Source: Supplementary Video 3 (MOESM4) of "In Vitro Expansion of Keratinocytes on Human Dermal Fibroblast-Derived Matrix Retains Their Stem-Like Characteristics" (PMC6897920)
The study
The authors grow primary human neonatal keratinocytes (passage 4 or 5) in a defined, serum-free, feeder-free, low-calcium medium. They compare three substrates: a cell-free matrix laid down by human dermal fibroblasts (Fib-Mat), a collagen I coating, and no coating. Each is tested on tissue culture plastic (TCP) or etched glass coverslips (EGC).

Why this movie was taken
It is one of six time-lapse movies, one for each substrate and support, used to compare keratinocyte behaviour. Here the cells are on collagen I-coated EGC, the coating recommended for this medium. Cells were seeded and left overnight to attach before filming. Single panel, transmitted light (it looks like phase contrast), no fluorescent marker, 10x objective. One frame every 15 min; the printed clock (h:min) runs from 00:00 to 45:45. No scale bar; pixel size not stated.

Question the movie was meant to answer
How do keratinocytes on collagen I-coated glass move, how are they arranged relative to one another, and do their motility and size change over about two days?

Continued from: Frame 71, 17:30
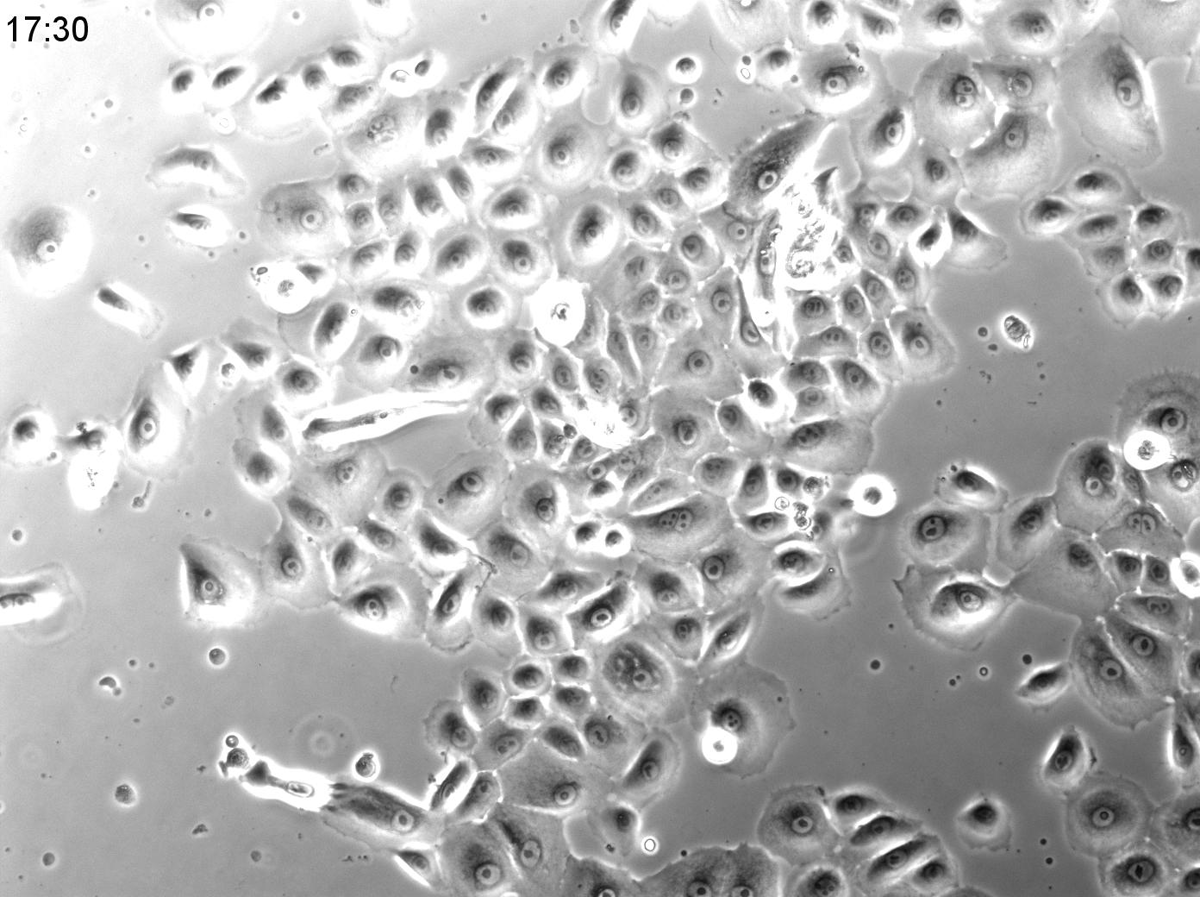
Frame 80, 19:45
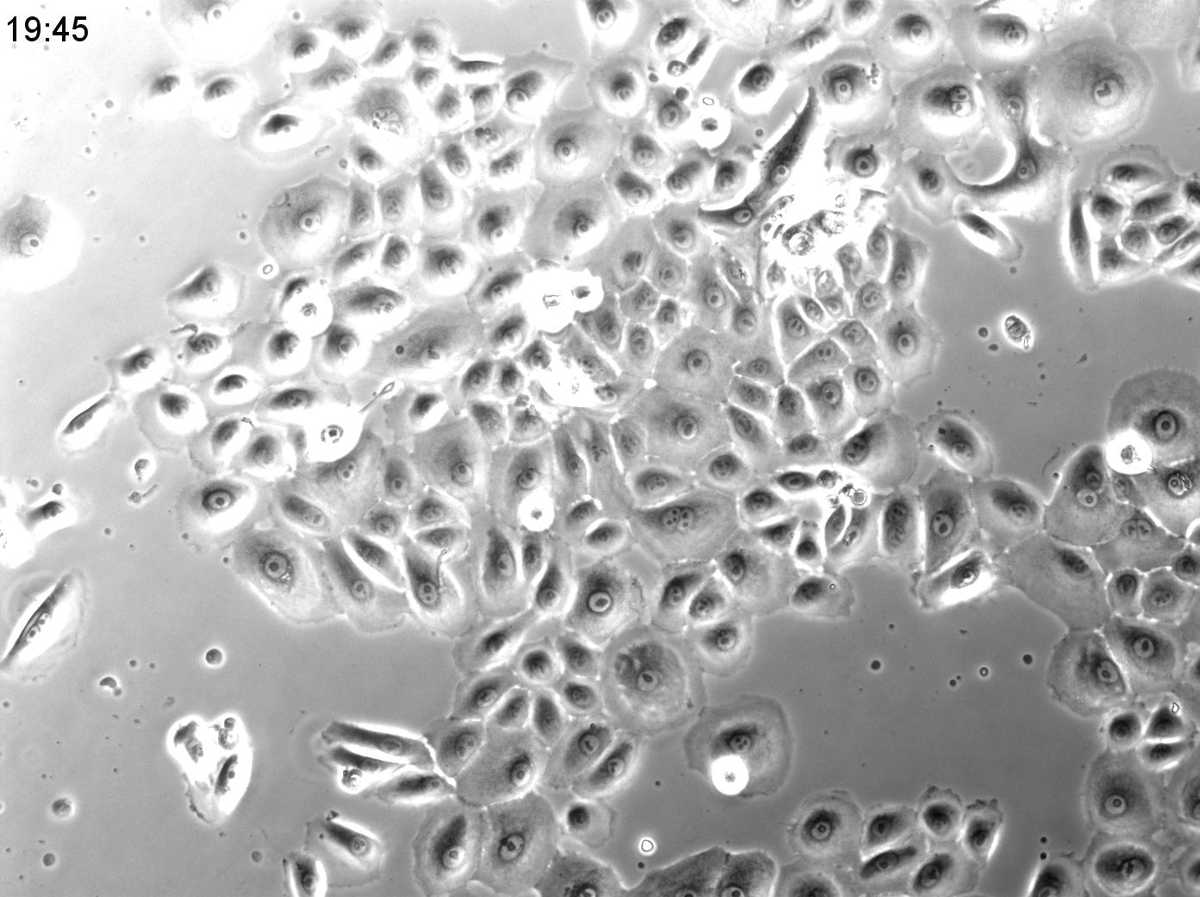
The keratinocytes are turning separate groups into one larger colony, and this interval adds bridging toward the right-hand group. Spreading cells on both sides narrow the open glass until, by 19:30, a row of broad cells joins that group to the colony. Singles from the left join the upper flank. The cell beside the refractile cluster also leaves it for the colony, so the linking chain did not last.

Joining and tearing continue together. The drawn-out cell that had spanned the left flank for hours snaps back by about 18:15 into a rounded body with a thin tail, as expected if one anchorage gives way under tension. In the lower left, a flat cell breaks from the colony and contracts into a clump with its refractile companion. Two cells push out from the central column by 19:00, elongate side by side and stay attached by narrow contacts as a third aligns with them. Among the large upper-right cells, a curved gap opens and one cell stretches along it, probably because traction exceeds weak adhesion.

Proliferation continues: a lower-flank cell rounds by 18:15, is a doublet at 18:30 and has respread as two by 19:00, and rounded cells on the upper flank divide between 18:15 and 18:45. Another, newly round at 19:45, may follow.

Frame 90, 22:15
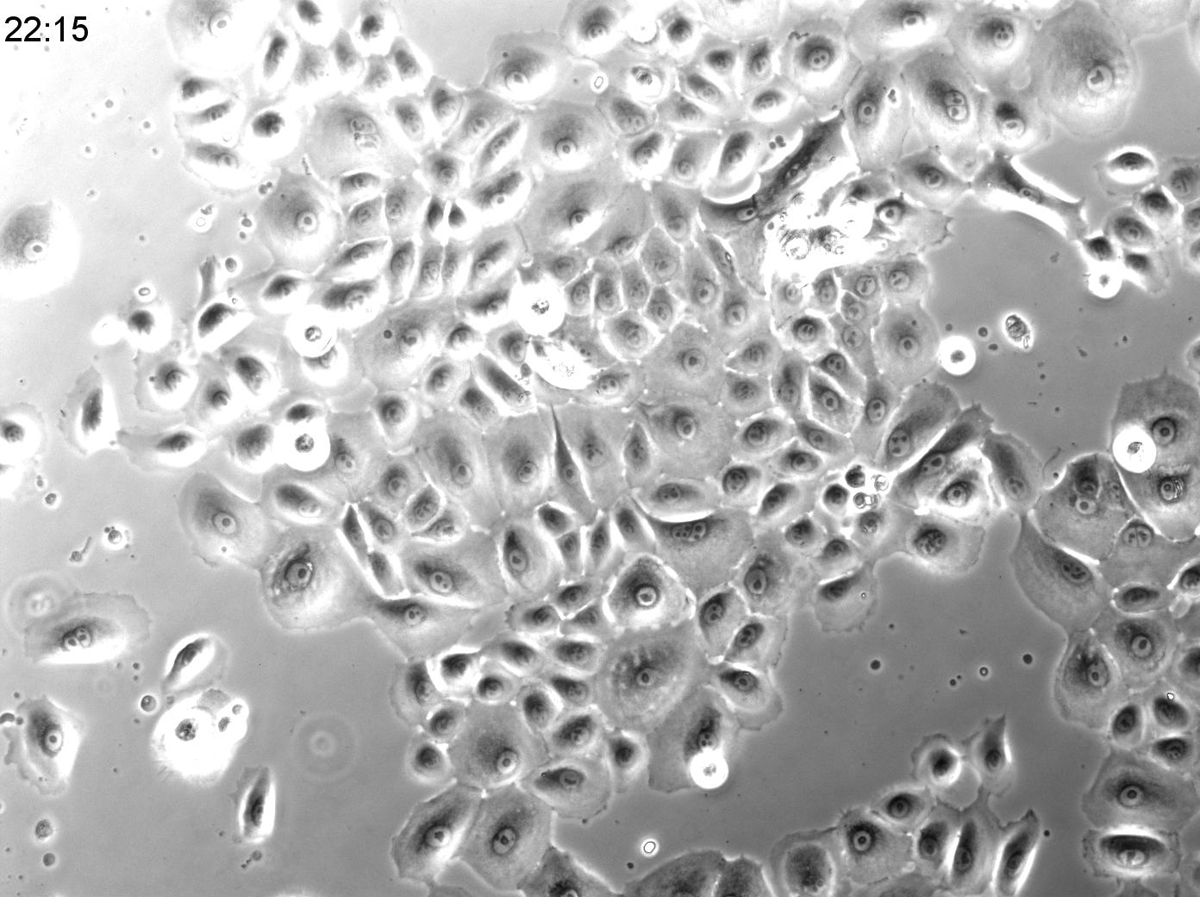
The keratinocytes keep remodelling their contacts while crawling and dividing. Beside the curved gap among the large upper-right cells, the stretched cell pulls into a taut strap and reaches the small group across the glass, so the cell previously lining a tear now links two groups. The earlier bridge to the right-hand group bunches up and its contact narrows but holds, probably under actomyosin tension. The cells that had lined up beside the central column lose their narrow contacts from 20:15, and at least two crawl away together toward the field's edge. Below, the broad cell carrying a persistently round cell rejoins the central column, while a narrow cell leaves the colony's left flank and reaches the refractile clump.

Divisions continue: one in the upper right-hand group is round at 20:15, a doublet at 20:45 and a pair by 21:00, and a lower-left colony cell is round by 21:30, doubled at 21:45 and two narrow cells at 22:15. A small loner joins the upper right-hand group by 21:15, then rounds. Another crawls off the bridge onto open glass and rounds by 21:45. Both resemble the earlier crawl-then-divide cells, but neither has yet split, so detachment or death remains possible. Large, flat cells still coexist with small, mobile ones.

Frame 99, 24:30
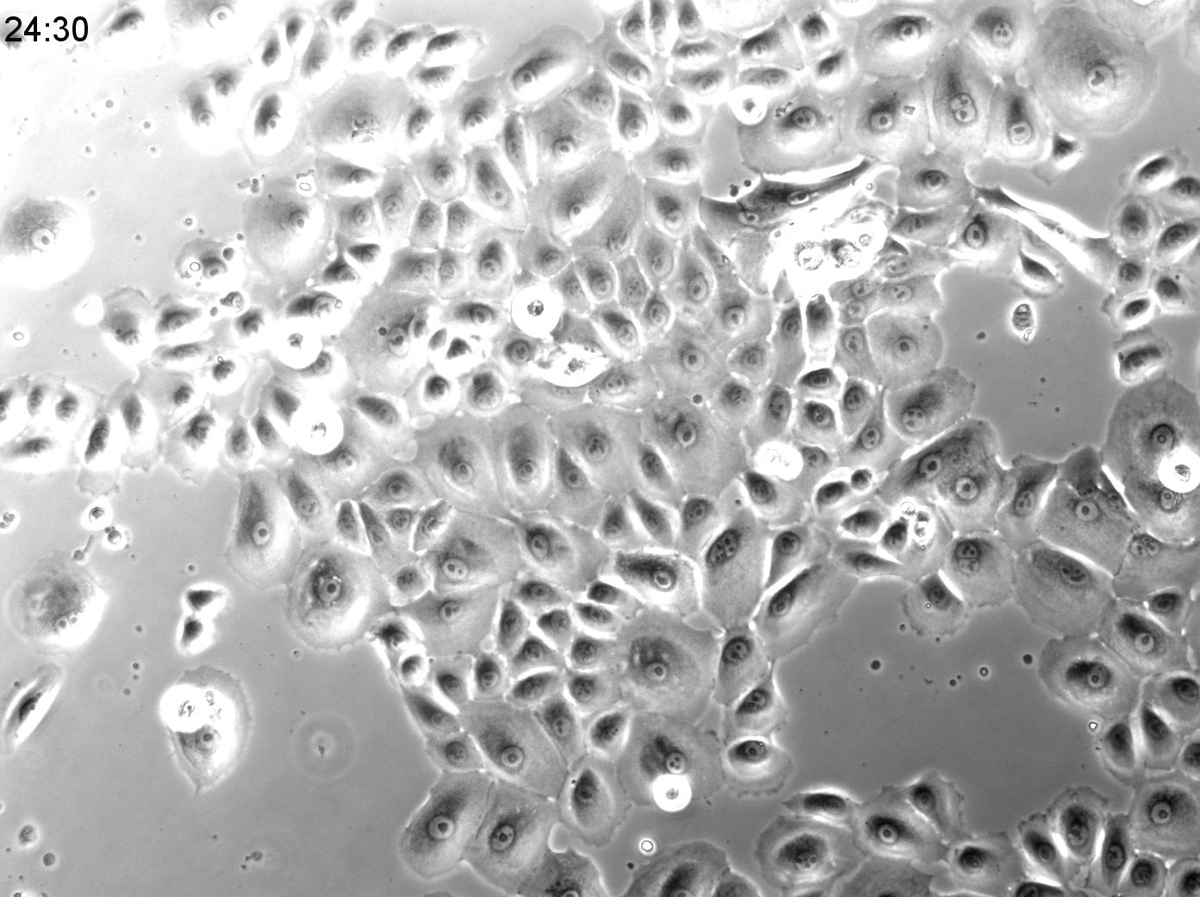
The two rounded cells whose fate was open were in mitosis. The one on open glass beyond the bridge is a bright doublet by 22:30 and two flat cells by 23:00; the former loner in the upper right-hand group is two narrow cells by 23:00. A neighbour there also rounds, and is a pair at 23:00. Beside the refractile clump, a crawling cell contracts, is round by 24:00 and paired by 24:30, so division needs no colony contact.

Daughters resume crawling within about an hour, and small cells cross the open glass to the strap and right-hand group, though exchanges there blur parentage. Proliferation thus supplies new migrants.

Links also strengthen. The taut strap holds throughout, while the bunched bridge cells respread and widen their connection, so that contraction was reversible. The left flank grows into an arm meeting the cells at the field's edge. Bright seams persist, and a gap-spanning spike in the central colony disappears as neighbours close in.

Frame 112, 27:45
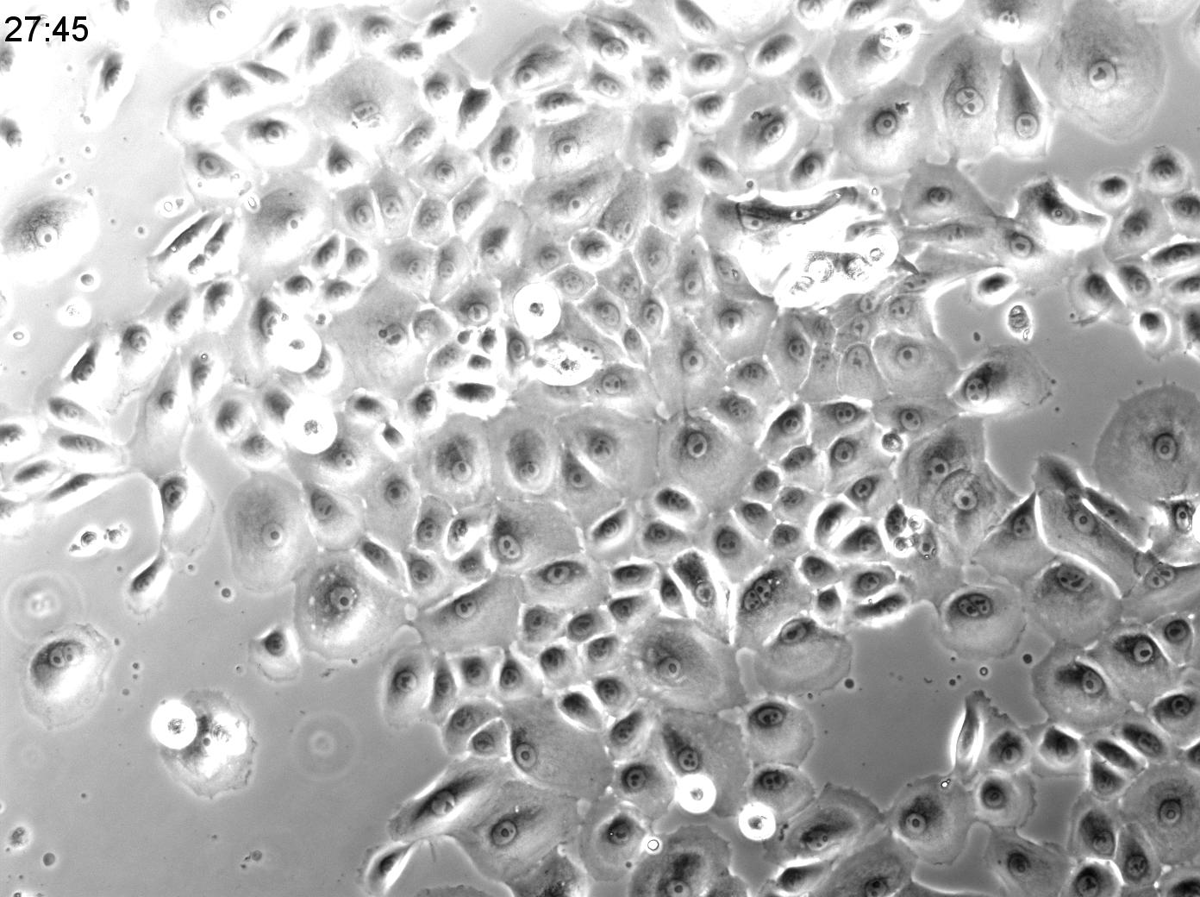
The keratinocytes are filling open glass from its margins, by broadening and crawling more than by sealing it as one advancing sheet. Around the inlet between central column and right-hand group, edge cells push fan-shaped lamellae onto the collagen. One cell on its upper lip apparently extends into the gap, retreats along the edge, then repeats this, suggesting that adhesion to neighbours competes with outward protrusion. Another leaves the lower margin by 26:45 and crosses broadside as a crescent to the right-hand group by 27:45.

Tension keeps remodelling links. The taut strap shortens by about 26:00, and its cell respreads between the groups. Beneath the bright debris, a gap closes and cells flatten together, yet a new fissure opens beside a stretched cell lower in the colony.

A round central-column cell is a doublet by 25:00 and respreads. The isolated newborn pair separates, with the cells apparently heading for different groups. A large loner narrows, moves and respreads, so large size does not preclude motility.

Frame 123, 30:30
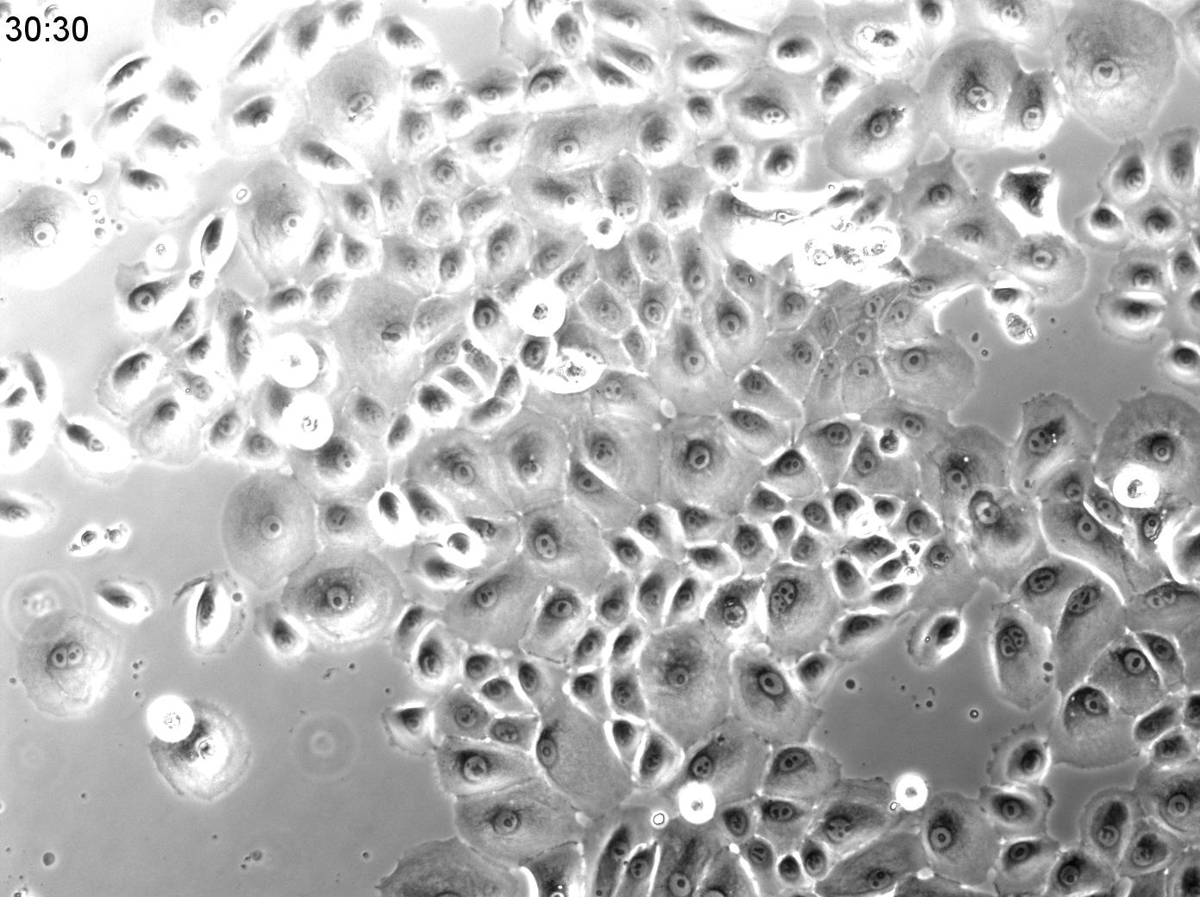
The keratinocytes meet neighbours and leave them again, so gathering on one side is offset by scattering on the other. At the inlet's upper lip, a small cell extends a fan, narrows against the large cell with more than one nucleus by 29:30 and flattens along its side at 30:00. By 30:30 it has shrunk onto open glass while the large cell sits with the right-hand group. This resembles contact inhibition of locomotion, though a simple loss of grip would look similar.

Above, a bridge cell is free of the colony edge by 29:00, crosses broadside and respreads by 30:30 against the large cells at the bridge's right-hand end, partly closing the notch there. On the left, the arm to the field's edge breaks into singles, so that link was temporary too.

The crescent that reached the right-hand group, or a neighbour there, turns back and crawls along the lower margin from 28:30. The same cell contracts at 30:15 and is round at 30:30, probably entering mitosis. In the upper right-hand group, a cell round at 28:15 is a doublet by 28:45. In the tight small-cell patch, a cell round at 29:30 gives way to small neighbours by 30:00, probably a division. Crowding and proliferation thus maintain small cells there, while large ones persist.

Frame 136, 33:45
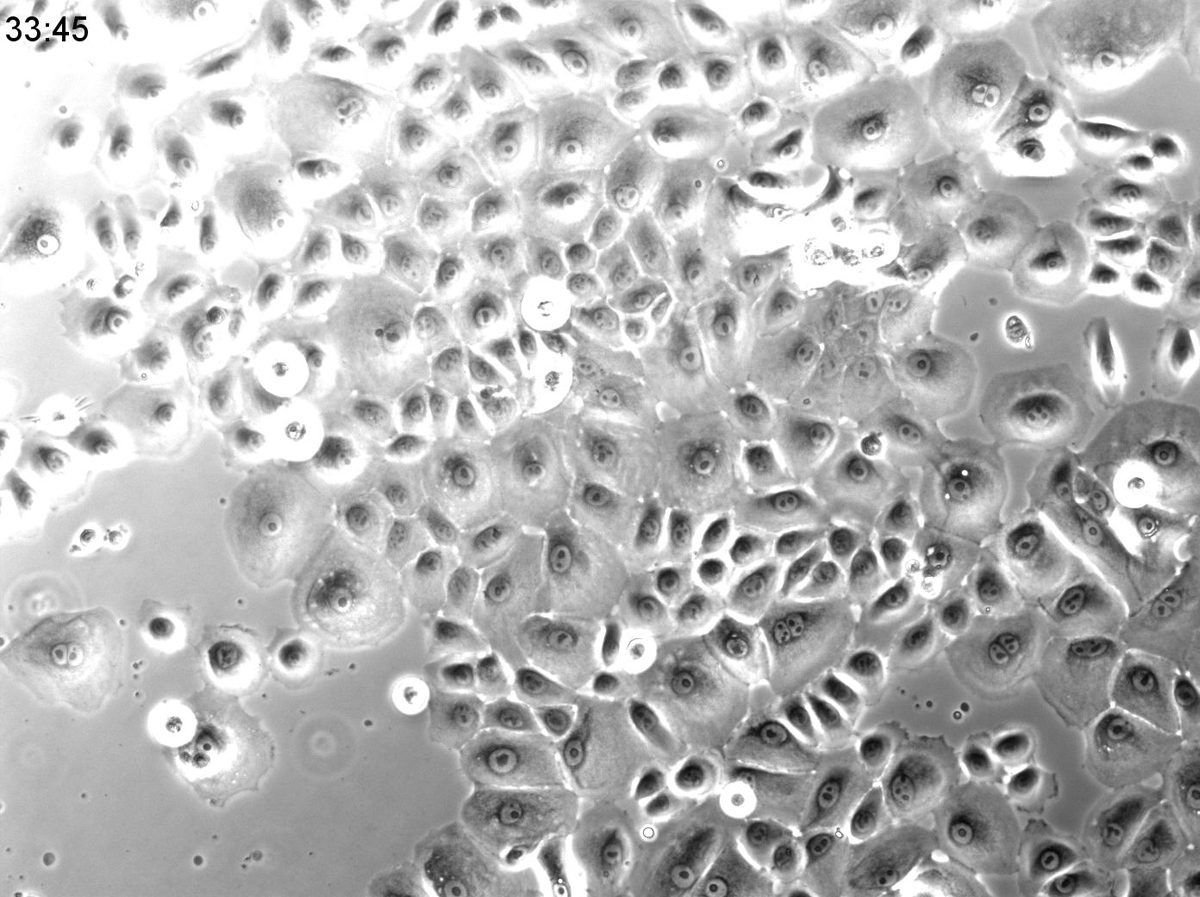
The keratinocytes are closing the inlet between the central column and the right-hand group by crawling in side by side. Cells from the small-cell patch line up along its upper lip by 32:00, then shift down the column's margin as a row of narrow cells, with bright seams still between them. Others link the patch to the large cell with more than one nucleus by 33:15. This looks like streaming of loosely attached neighbours, probably aligned by contact and crowding, rather than a sealed sheet advancing.

Proliferation helps fill the gap. The round cell on the lower margin was in mitosis: it is a doublet at 30:45, a pair at 31:00 and respreads by 31:30. A second cell there is round at 31:45, a doublet at 32:15 and two small cells by 32:30. In the upper right-hand group, a cell round from 32:45 is a doublet at 33:30.

Elsewhere tension wins. The cell that formed the earlier upper strap stretches again from about 31:45, thins to a thread by 33:15 and recoils against the large cells by 33:30, while a strip of open glass divides part of the right-hand bridge. Small cells persist mainly where cells crowd and divide.

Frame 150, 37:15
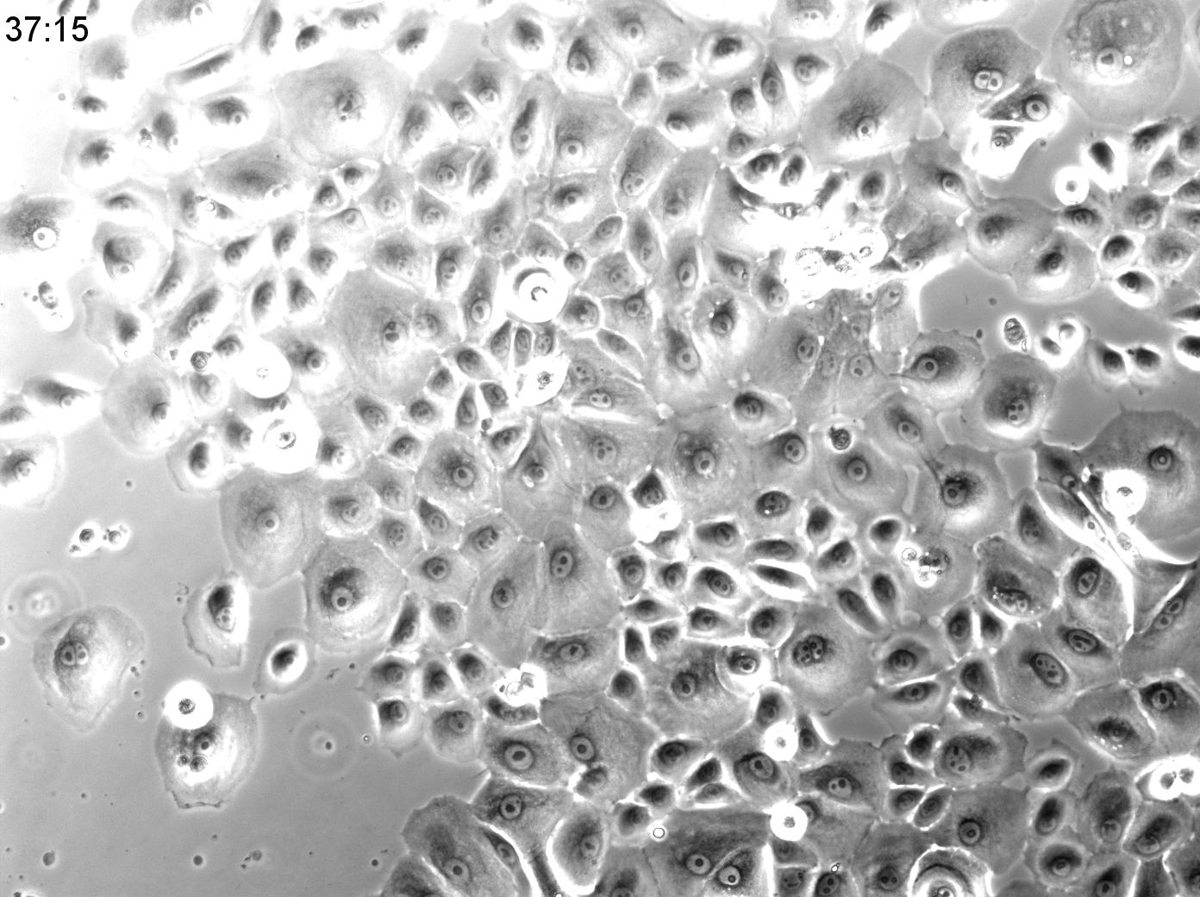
The keratinocytes nearly close the inlet by filling it from within. Small cells from the patch stream into the open glass, while the broad cell with more than one nucleus on its far side draws back out of the inlet against its neighbours and spreading cells on the lower margin meet them. By 37:15 only pockets remain, so large cells appear to yield space to smaller, more mobile neighbours, probably by contact-triggered retraction or crowding.

Divisions help. A lower-margin cell is round at 35:15 and a narrow pair lies there by 36:00; another, round at 36:00, is followed by small narrow cells by 36:45. Beyond the bridge, two cells on open glass divide in turn: one is round at 35:15 and a doublet at 35:45, the other round at 36:45 and a doublet at 37:15. The round cell at the colony's lower-left edge splits at 34:15 and is a pair at 34:30. Near the field's edge, a large, well-spread cell pulls in its margins at 36:30, is round at 36:45 and a doublet at 37:15, so large spread cells can still enter mitosis.

Motility persists: a small loner at the lower left crosses to the left flank in about two hours. The small-cell patch loosens as it streams, while large, flat cells persist.

